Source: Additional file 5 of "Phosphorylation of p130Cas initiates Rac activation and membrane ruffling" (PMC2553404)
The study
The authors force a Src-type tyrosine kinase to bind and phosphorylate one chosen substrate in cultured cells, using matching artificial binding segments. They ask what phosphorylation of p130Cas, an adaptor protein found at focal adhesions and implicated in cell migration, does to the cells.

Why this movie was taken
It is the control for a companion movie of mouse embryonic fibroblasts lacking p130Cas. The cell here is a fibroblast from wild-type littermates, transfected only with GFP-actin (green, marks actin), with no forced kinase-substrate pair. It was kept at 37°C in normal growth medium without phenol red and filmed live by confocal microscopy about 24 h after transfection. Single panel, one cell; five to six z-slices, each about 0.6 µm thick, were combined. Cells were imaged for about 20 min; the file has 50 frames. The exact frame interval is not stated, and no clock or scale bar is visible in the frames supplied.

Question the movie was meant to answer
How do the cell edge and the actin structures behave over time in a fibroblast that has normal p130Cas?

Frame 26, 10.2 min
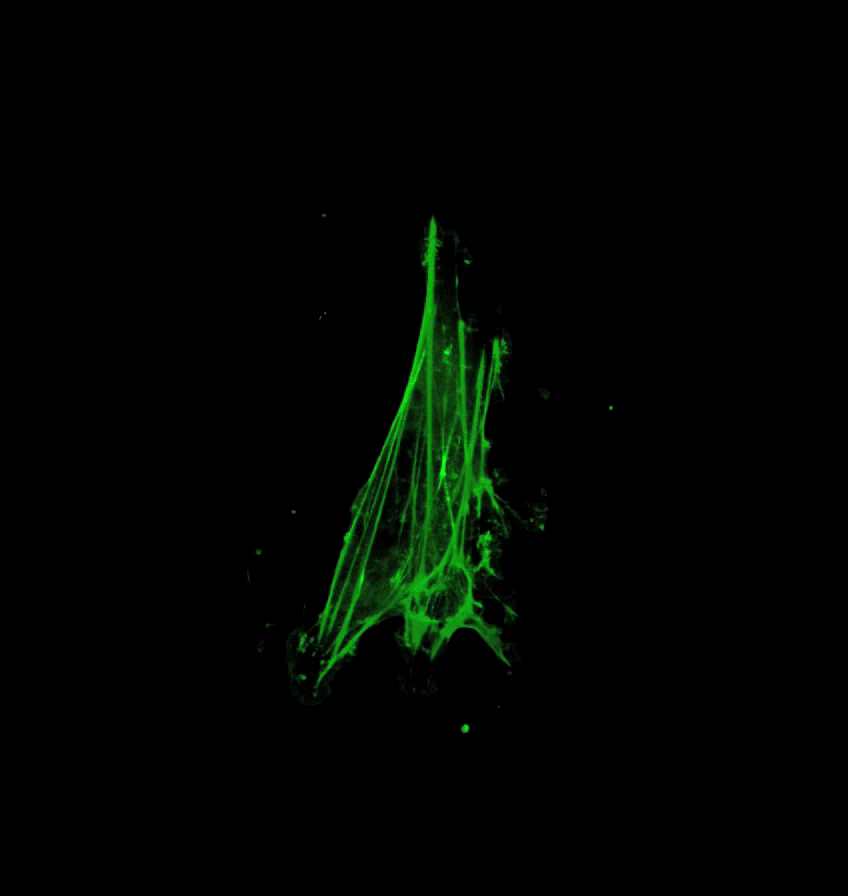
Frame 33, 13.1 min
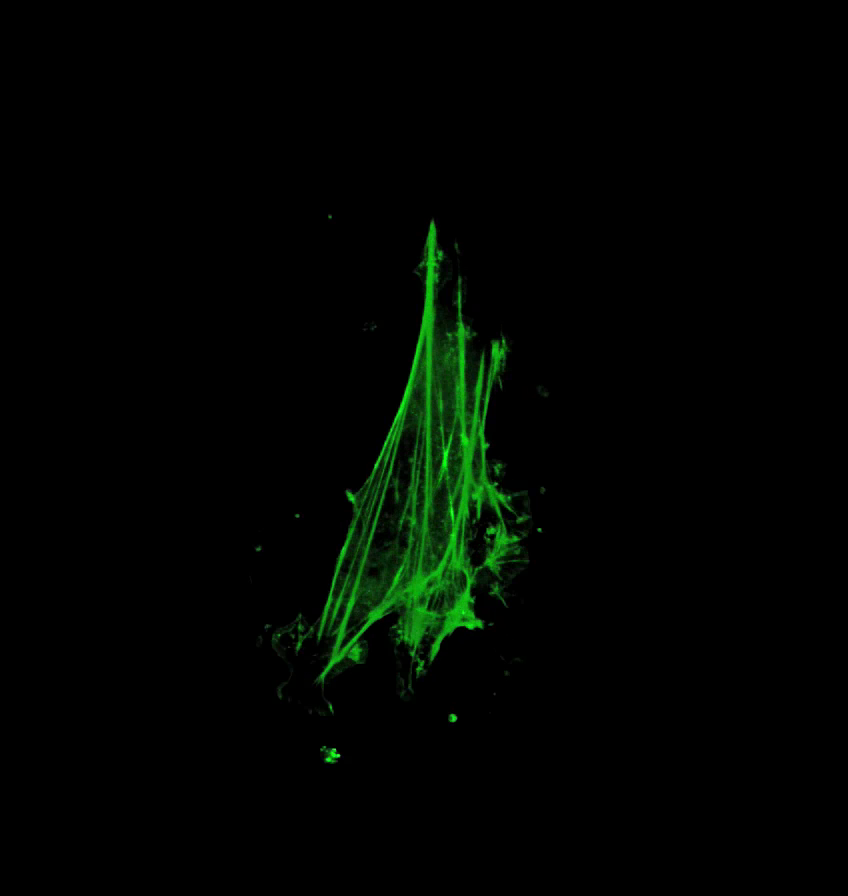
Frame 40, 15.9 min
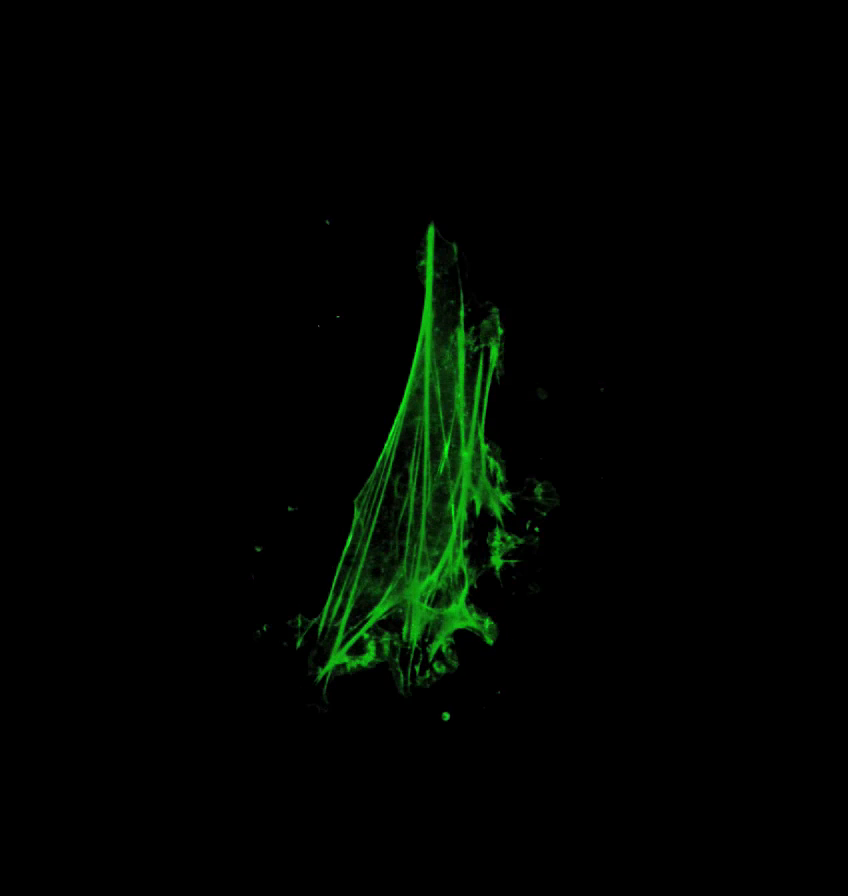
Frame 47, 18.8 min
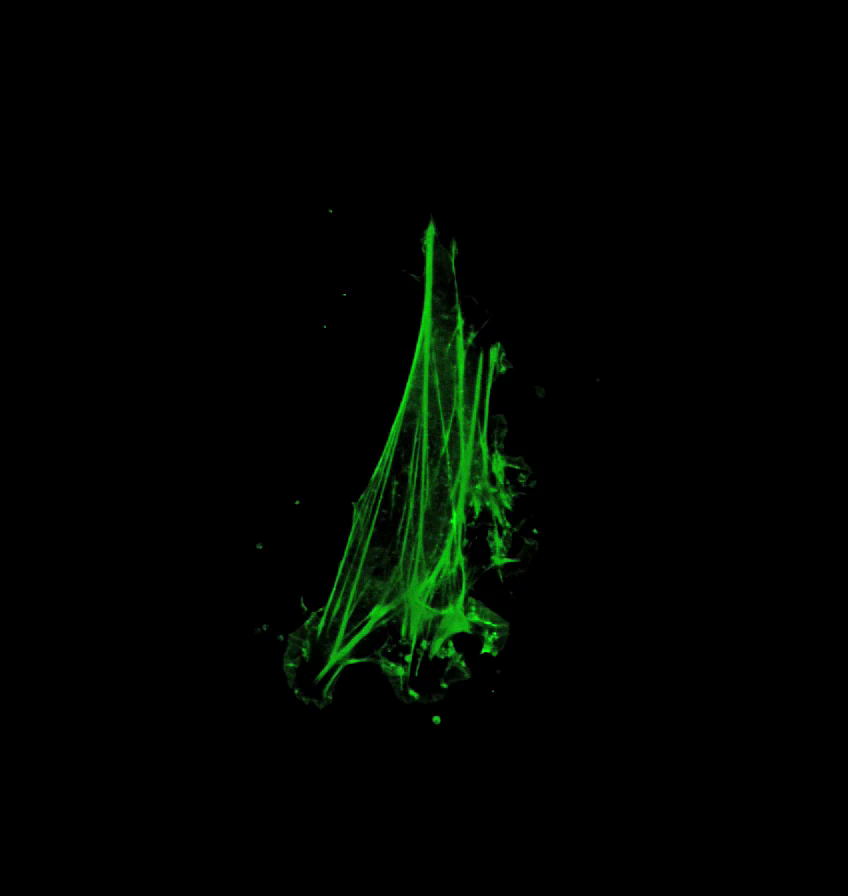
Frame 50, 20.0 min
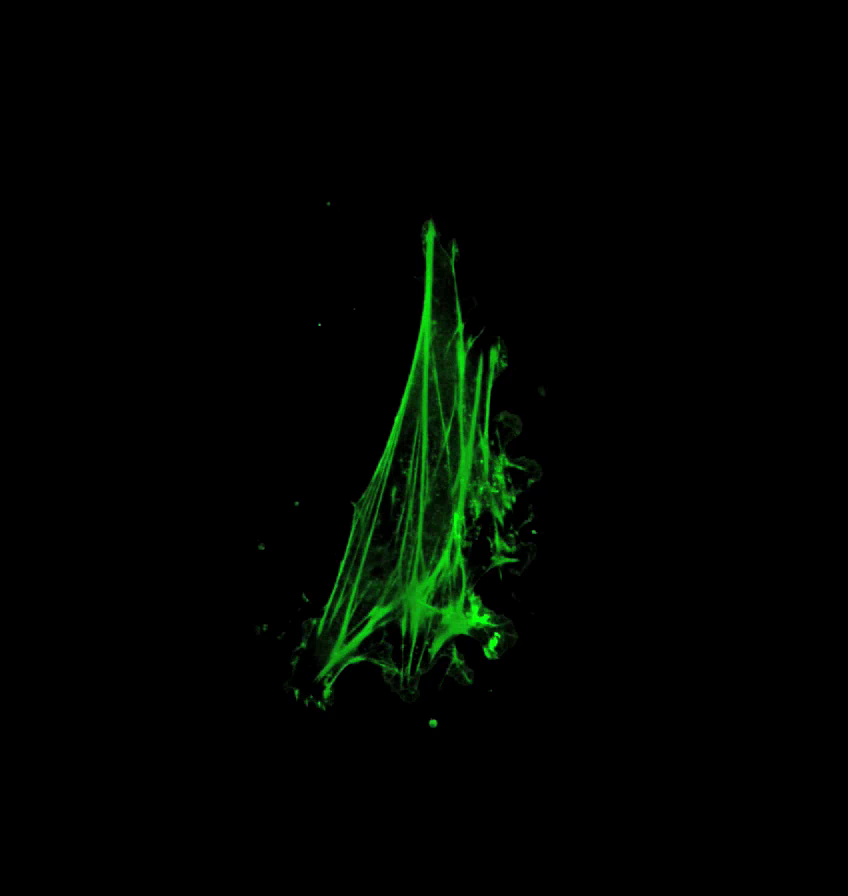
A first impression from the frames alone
A dense actin crescent travels sideways along the edge from one anchor to the next and leaves a smooth cable behind. Seen: a compact patch beside the corner fibers (about 13.1 min) becomes a crescent (14.7-15.1 min), lengthens toward the central protrusion (15.9-16.3 min) and merges with it by 17.1 min. A smooth concave edge remains, and the central protrusion then rounds into a rimmed sheet. Inference: this may be a laterally propagating ruffle or actin wave that hands assembly from one site to the next, so neighbouring protrusions may not be fully independent as the notes suggested. Alternative: the edge cable tightens and mechanically sweeps a folded ruffle along.

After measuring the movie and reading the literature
Two ruffling cell edges meet; a cable remains
In one normal mouse fibroblast, seen once, a bright ring-like actin ruffle spreads from one anchored corner, meets the thin edge of the neighbouring protrusion, fades on its own side while the meeting point brightens, and leaves a thin curved actin cable.

This rests on one event in one cell, with no full repeat in four other movies. The decisive tests, photobleaching the crest and faster frames, cannot be run here.

A normal fibroblast stands at its broad end on a few fibre-anchored points with concave notches between them. The first reader saw a dense crescent slide from the corner anchor to the central protrusion, leave a cable, and perhaps hand on the work of protrusion.

The first part holds. A patch beside the corner fibres opens into a half-ring. Its crest moves steadily, 2.3 px per frame from frame 34 to 40, while the fibres stay still, and its track beats all 30 frame-shuffled nulls. Patches fading in place do not explain it.

The crossing does not hold as described. A faint sheet runs 12-16 px ahead of the crest, and the neighbour's flank advances to meet it. The gap shuts from both sides at frames 39-40. Two maxima then coexist; the brightest point jumps about 14 px past the extrapolated track, and the seam patches then stay put. So the sequence is advance, step, stall.

Some evidence favours a transfer. The old crest loses signal while the seam gains it, and the seam is brighter than the two faint sheets added together. New assembly, folding, or a slide too fast for 0.4-min frames could each do this.

The cable is real. The half-ring's lower limb thins from 12 to about 3 px while its centre stays within 4 px, and the space behind goes nearly black. A cable sweeping the ruffle along should have moved, though retraction of the outer margin may help clear the web. The same notch made a smooth cable earlier without a comparable crossing.

A hand-off to the whole central sheet is not supported: its right lobe was growing before contact.

My inference, about 0.6, is fusion of two lamellipodia, one carrying a ruffle, followed by subsidence of the web to an edge bundle. Assembly, tension and signalling are untested. In S2 an internal ring looks similar. In S3 an edge step runs along a concave border, though one of two tests failed. One cell per condition says nothing about p130Cas.

The source paper reports only extensive ruffling, and its figures opened do not show this. The nearest opened paper, PMC4289068, describes dorsal actin arcs that travel and fuse; edge waves, depleted rings and concave cables are also in print. What is left is a small new instance of known behaviours.

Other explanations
1. One actin wave crosses to the neighbour and hands on assembly: 0.17. For: left signal falls as right rises; seam exceeds overlap of the sheets. Against: position jumps about 14 px beyond the extrapolated track in frame 41, two peaks coexist in frame 40, brightness stalls at the seam, and the central right lobe grew before contact.
2. A tightening cable sweeps a folded ruffle sideways: 0.14. For: lower margin at x=375 retreats from y=674 to 660 (frames 42-44), cable thins; the seam excess could be folding. Against: cable centre stays at y=657-661 and the crest moved from frame 34, before a cable was visible.
3. Independent patches in place throughout: 0.06. Against: the 14-px graded track beats all 30 shuffled nulls. Fits the seam patches only.
4. Drift, focus, saturation or compression artefact: 0.03. Against: still fibres, few near-saturated pixels, steady mean.

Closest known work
Nearest opened: PMC4289068 (passages). Circular dorsal ruffles in fibroblasts expand, split into arcs, travel laterally between nucleus and edge, and fuse or annihilate on collision. Same: expanding arc meeting another structure. Differs: on the dorsal surface, not in a web between two anchors, no edge cable.
PMC2581916 (passages): spreading fibroblasts with edge-contraction domains moving laterally at 0.38 µm/s. Same: lateral edge activity. Differs: periodic contractions, larger extent, no fusion. It cites Döbereiner 2006 'Lateral membrane waves', not opened.
PMC5481797 (passages): dorsal rings are actin-assembly fronts with actin-depleted interiors. Same: dark space behind. Differs: dorsal, no cable.
PMC10482382 (passages): actin cables at concave edges of epithelial colonies, with a model. Same: concave cable. Differs: no travelling ruffle.
PMC3718327 and PMC7380942: search hits only, not opened.
Left as new: only the combination, once, of ruffle advance, fusion with the neighbour's sheet and a cable left between anchors.

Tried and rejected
Continuous crossing at constant speed: rejected by extrapolation; the 10-frame line search also beats its null (97.9 against 50.1) but at 2.0 px/frame from x=355 it ends near x=373, short of the neighbour. Simple overlap of two sheets as the source of seam brightness: not enough. Assembly handed to the central right lobe: rejected, growth preceded contact. Mean-brightness centroid of the left lobe: misleading before frame 36. First S3 tracking test: failed; the positive second test is post hoc. Early-event tracking (frames 4-15): band includes bright corner fibres, so no clean crest track. p130Cas dependence: not testable with one cell per condition. Physical speeds: not given, no scale bar in the movie.

